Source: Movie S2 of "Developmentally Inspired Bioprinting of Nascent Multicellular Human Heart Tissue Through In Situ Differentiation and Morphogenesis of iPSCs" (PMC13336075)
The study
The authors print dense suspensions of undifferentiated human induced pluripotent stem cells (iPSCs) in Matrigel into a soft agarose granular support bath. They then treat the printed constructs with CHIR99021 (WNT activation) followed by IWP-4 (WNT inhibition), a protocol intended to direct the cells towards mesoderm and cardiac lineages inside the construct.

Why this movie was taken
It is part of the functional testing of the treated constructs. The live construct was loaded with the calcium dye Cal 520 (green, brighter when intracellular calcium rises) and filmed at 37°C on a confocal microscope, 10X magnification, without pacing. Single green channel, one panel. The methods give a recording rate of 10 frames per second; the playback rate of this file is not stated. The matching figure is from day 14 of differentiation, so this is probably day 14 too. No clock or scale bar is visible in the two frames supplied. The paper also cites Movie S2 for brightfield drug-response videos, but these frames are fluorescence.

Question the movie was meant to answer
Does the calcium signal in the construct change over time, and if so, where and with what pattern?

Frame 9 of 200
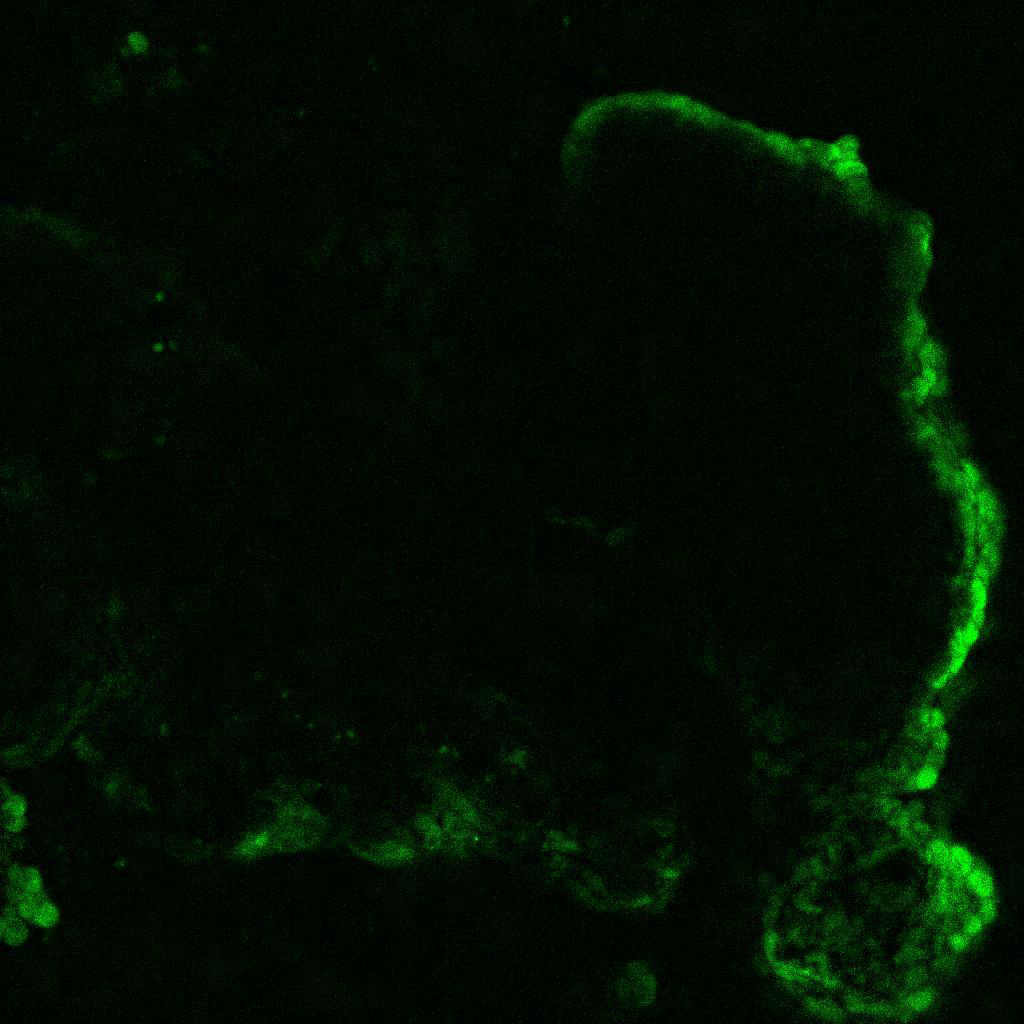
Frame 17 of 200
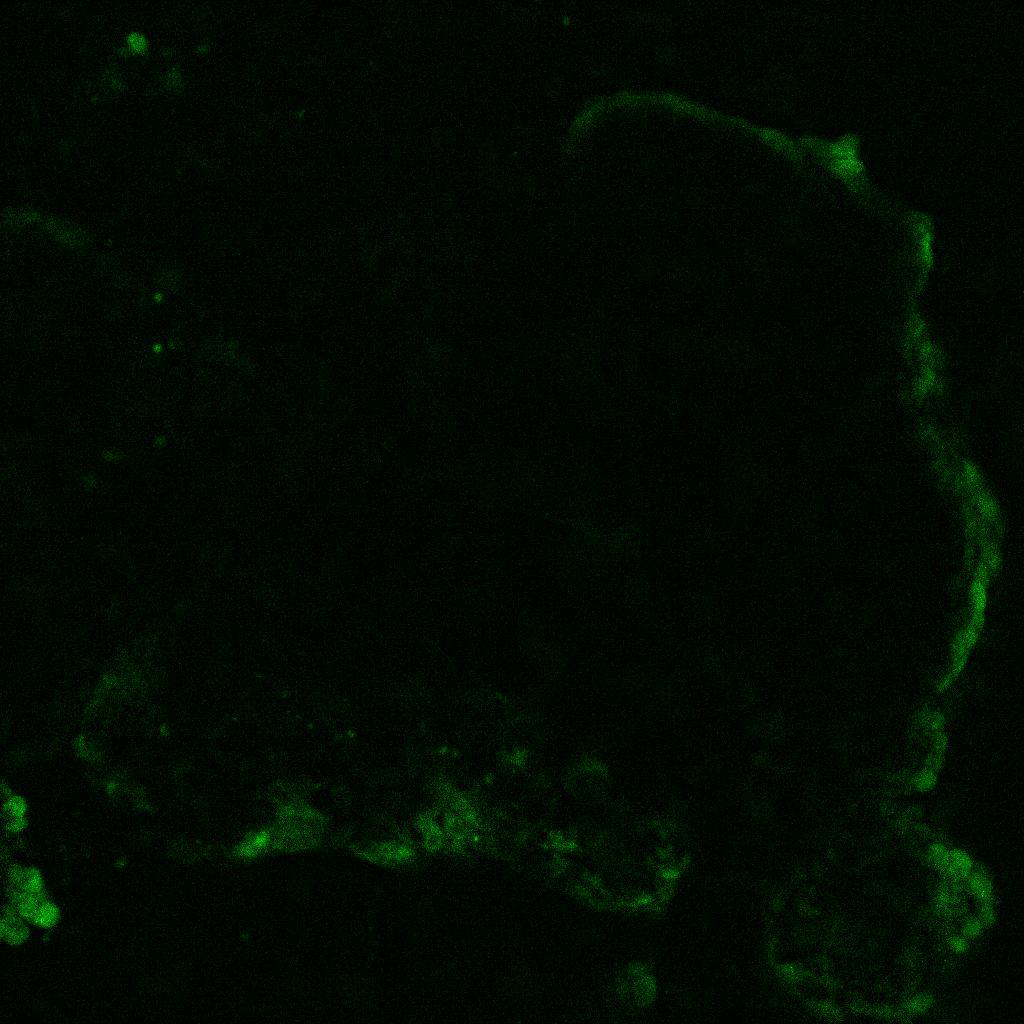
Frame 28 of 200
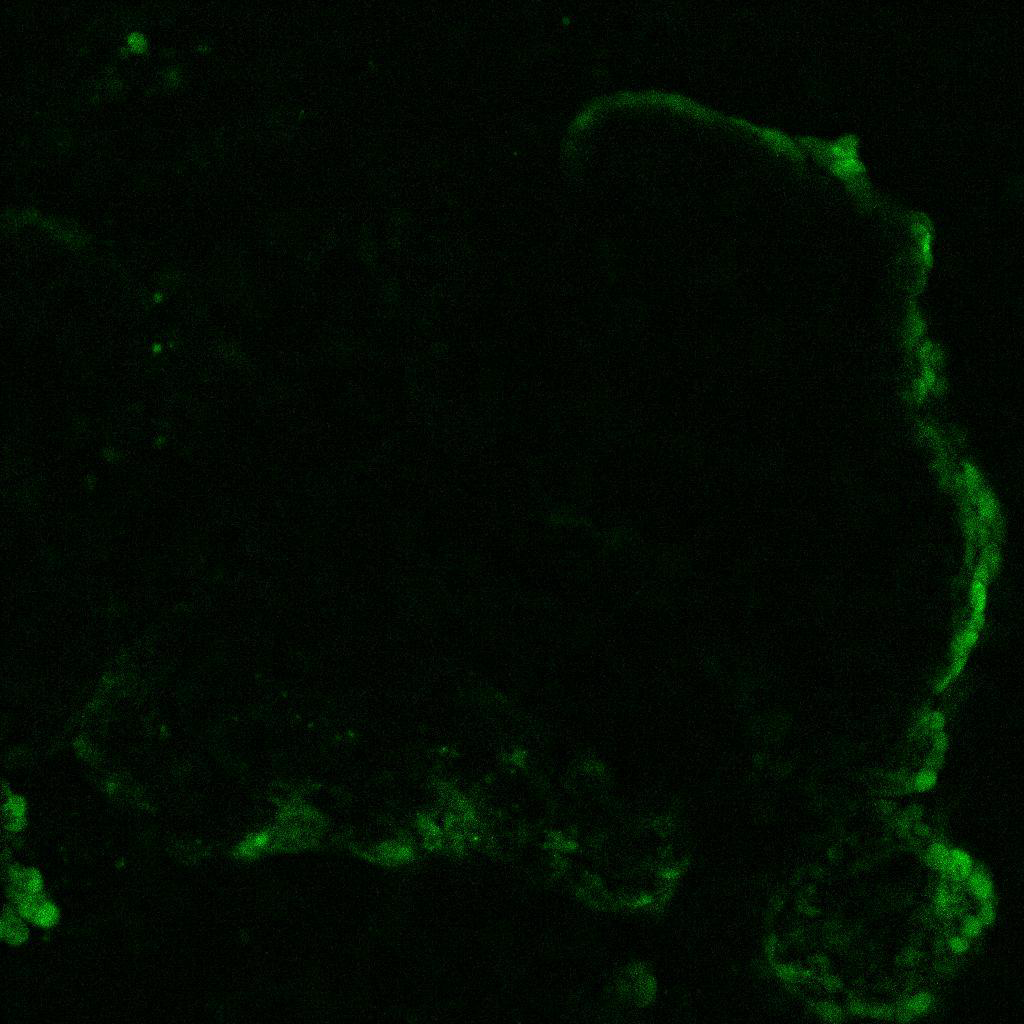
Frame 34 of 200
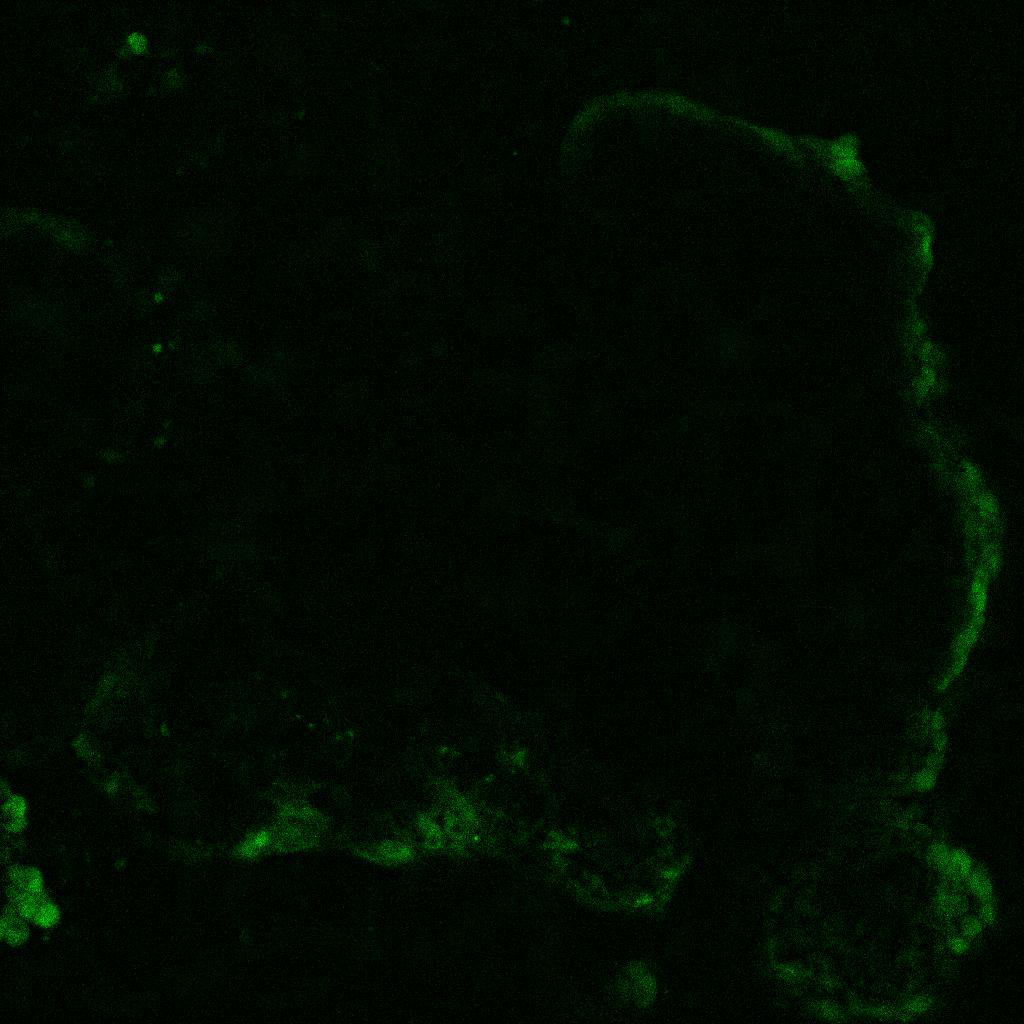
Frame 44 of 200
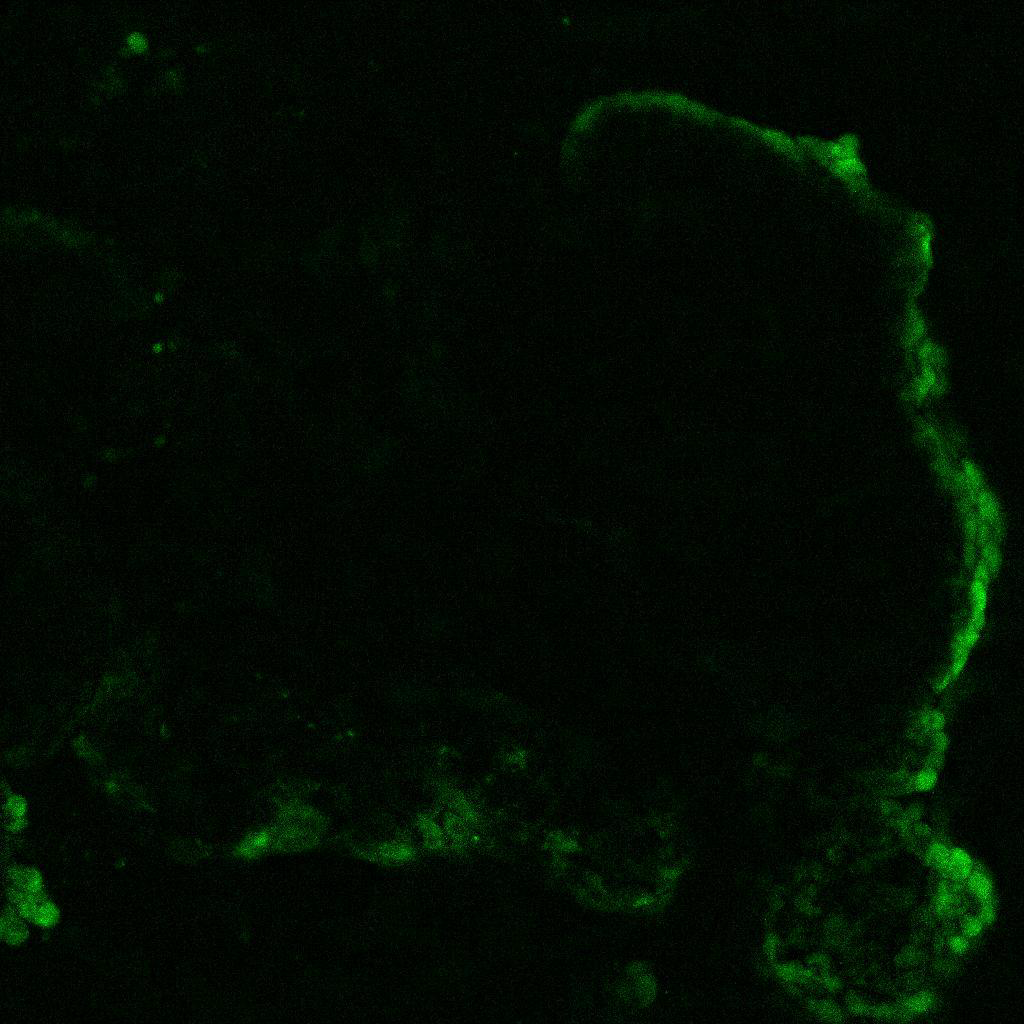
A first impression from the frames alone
The spindle cell's solo flashes occur only late in the wall's cycle, as if each wall beat resets it. Seen: solo flashes at frames 6, 38, 52, 83, 152 and 181 all come one to five frames before a wall upstroke, none early in recovery, and the cell also brightens with the wall. If solo flashes fell at random in a 16-frame cycle, six out of six in the last five frames would be unlikely. Where the preceding beat is in the same continuous stretch, they follow it by about 10 to 16 frames. Wall intervals that contain a solo flash (15 to 18 frames) are not shorter than those without one (15 to 17). Inference: the wall may activate and reset this cell while the cell usually fails to excite the wall, that is, one-way or source-sink limited coupling. This refines the earlier reading of a simply independent rhythm. Six events are few.

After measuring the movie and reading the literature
A lone cell flashes just before tissue beats
In one movie of lab-grown heart tissue, a single small cell lights up with nearly every tissue beat and also flashes alone a few times, always late in the pause before the next beat, as if each beat restarts its timer, while its neighbours stay quiet.

Direct tests of cause (stimulating or removing the cell, voltage imaging, a longer recording) cannot be done on this file, and the late timing rests on few events: on the three flashes that stand well clear of the next beat it is not significant (p = 0.063).

The construct beats as a unit: wall, round bud and scattered interior cells brighten about every 16 frames, 1.6 s at the stated 10 frames per second. In the dark area one slender, two-spot cell also flashes alone at frames 6, 38, 52/53, 83, 152 and 181/182, each well above noise (z 7 to 16). I found two more pre-beat flashes, a weaker one at 21 and one at 188, just after a cut. The averaged solo frames show only this cell.

The first reader's timing holds as description. Eight of eight flashes come within 5.7 frames before a beat. Early flashes are not hidden by the bright wall: in 0 of 11 beats did the cell's residual exceed 0.15 between two and nine frames after upstroke, where a solo would reach about 0.5. With seven events a shift test gives p = 0.003 (0.04 in an earlier version). But four flashes lead by two frames or less, two perhaps by almost nothing, and may belong to the beat.

The cell joins 12 of 13 beats. The exception is telling: at frame 7, just after a solo, its surroundings are bright but it only continues to decay, as a refractory cell would; this argues against spill-over, though it happened once. A simulated clock restarted by each beat gives the pattern in up to 53% of runs, one ignoring the beat in at most 4%. So a beat-set timer is the best reading, about 0.7. Solos do not ignite visible neighbours or shorten the wall interval (16.3 versus 16.0 frames).

One-way electrical coupling is inference, about 0.4. The chief rival is a calcium store that refills after each beat and releases late, as in drug-treated rat trabeculae (PMC6062622); ten frames per second cannot separate them.

The passages found in the source paper describe only rhythmic transients. The supplement has no calcium traces. Figure 5c, which shows this experiment, could not be opened. Movie S1 is brightfield and tests nothing here. Phase resetting of human stem-cell cardiac spheroids is published (PMC12900431), so what is new is a possible single-cell example within its own tissue.

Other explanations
1. Late diastolic calcium-store release, timed by store refilling after each beat. SEEN for: late-only, local, non-spreading events. Against: solo and beat-linked flashes have similar amplitude and decay; both ends of the cell rise in the same frame in all solos with no clear travelling wave; full response two frames after the solo at 38. At 100 ms per frame it cannot be excluded, and it would still be a beat-set timer. 0.25.
2. Independent rhythm close to the wall's period. For: first four flashes 14.5-17 frames apart. Against: no flash near 67, 98, 114 or 129; at most 4% of simulations. 0.12.
3. Early member of the beat. For: five of the eight... four (6, 21, 38, 152) may lead by two frames or less, two of them by almost nothing. Against: 52/53, 83 and 181/182 lead by 3.5-5.7 frames and the cell fires again with the wall each time; wall, bud and nearby interior start within about 0.3 frame of each other with no focus at the cell. As sole explanation 0.08; as the explanation of some of the short leads, quite possible.
4. Two overlapping cells, one solo and one beat-linked. For: the lower spot is relatively brighter at beats. Against: both spots light in both kinds of event; no beat response at frame 7 right after a solo (one event). 0.07.
5. Noise, motion or file artefact. Against: z 6-16, no movement before the beat, no duplicates. Under 0.02.

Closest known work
NEAREST: PMC12900431 (opened at passages): phase resetting of spontaneously beating human iPSC-cardiomyocyte spheroids by optical stimulation, with entrainment and modulated-parasystole models. Same: a human stem-cell cardiac oscillator reset by an outside beat, giving intermittent extra beats. Differs: whole spheroids and imposed stimuli. What is left as new is only the setting: one cell within its own spontaneously beating tissue.
PMC6062622 (opened at passages): rat trabeculae with isoproterenol and caffeine; spontaneous calcium releases in diastole after a refractory period following each twitch; explains that neighbours sink the current of one cell. Same: late, local, beat-timed release that need not spread. Differs: drug-provoked, paced rat muscle, calcium waves.
PMC9780451 (opened at passages): cites sinoatrial imaging of cells firing at differing rates or only subthreshold within a synchronised tissue. Differs: pacemaker tissue, model study.
PMC8178324 (opened at passages): cardiomyocyte clusters synchronise at slower intervals than most of their isolated cells. Same: a community overrides faster single-cell rhythms. Differs: no between-beat solo firing in the passages read.
PMC5059139 (abstract only): asynchronous single-cell calcium oscillations in the mouse cardiac crescent before beating. Differs: before, not alongside, the organised beat.

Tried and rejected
Motion or bleed-through as the source of the beat-linked brightening (frame 7). A fixed small ROI first made the cell seem to lead the wall; a two-spot template allowing shifts replaced it. Cell as pacemaker of the wall: near-simultaneous onset, unchanged intervals. Looped end segment after frame 188: no match to earlier frames beyond noise. Automatic search for other solo flashers missed the known cell, so discarded. First wall onset entered as 6.95 in a check, corrected to 6.08 in a check. Tested and unfavourable: three clear solos alone, p = 0.063. Whether a solo itself resets the cell: too few events.

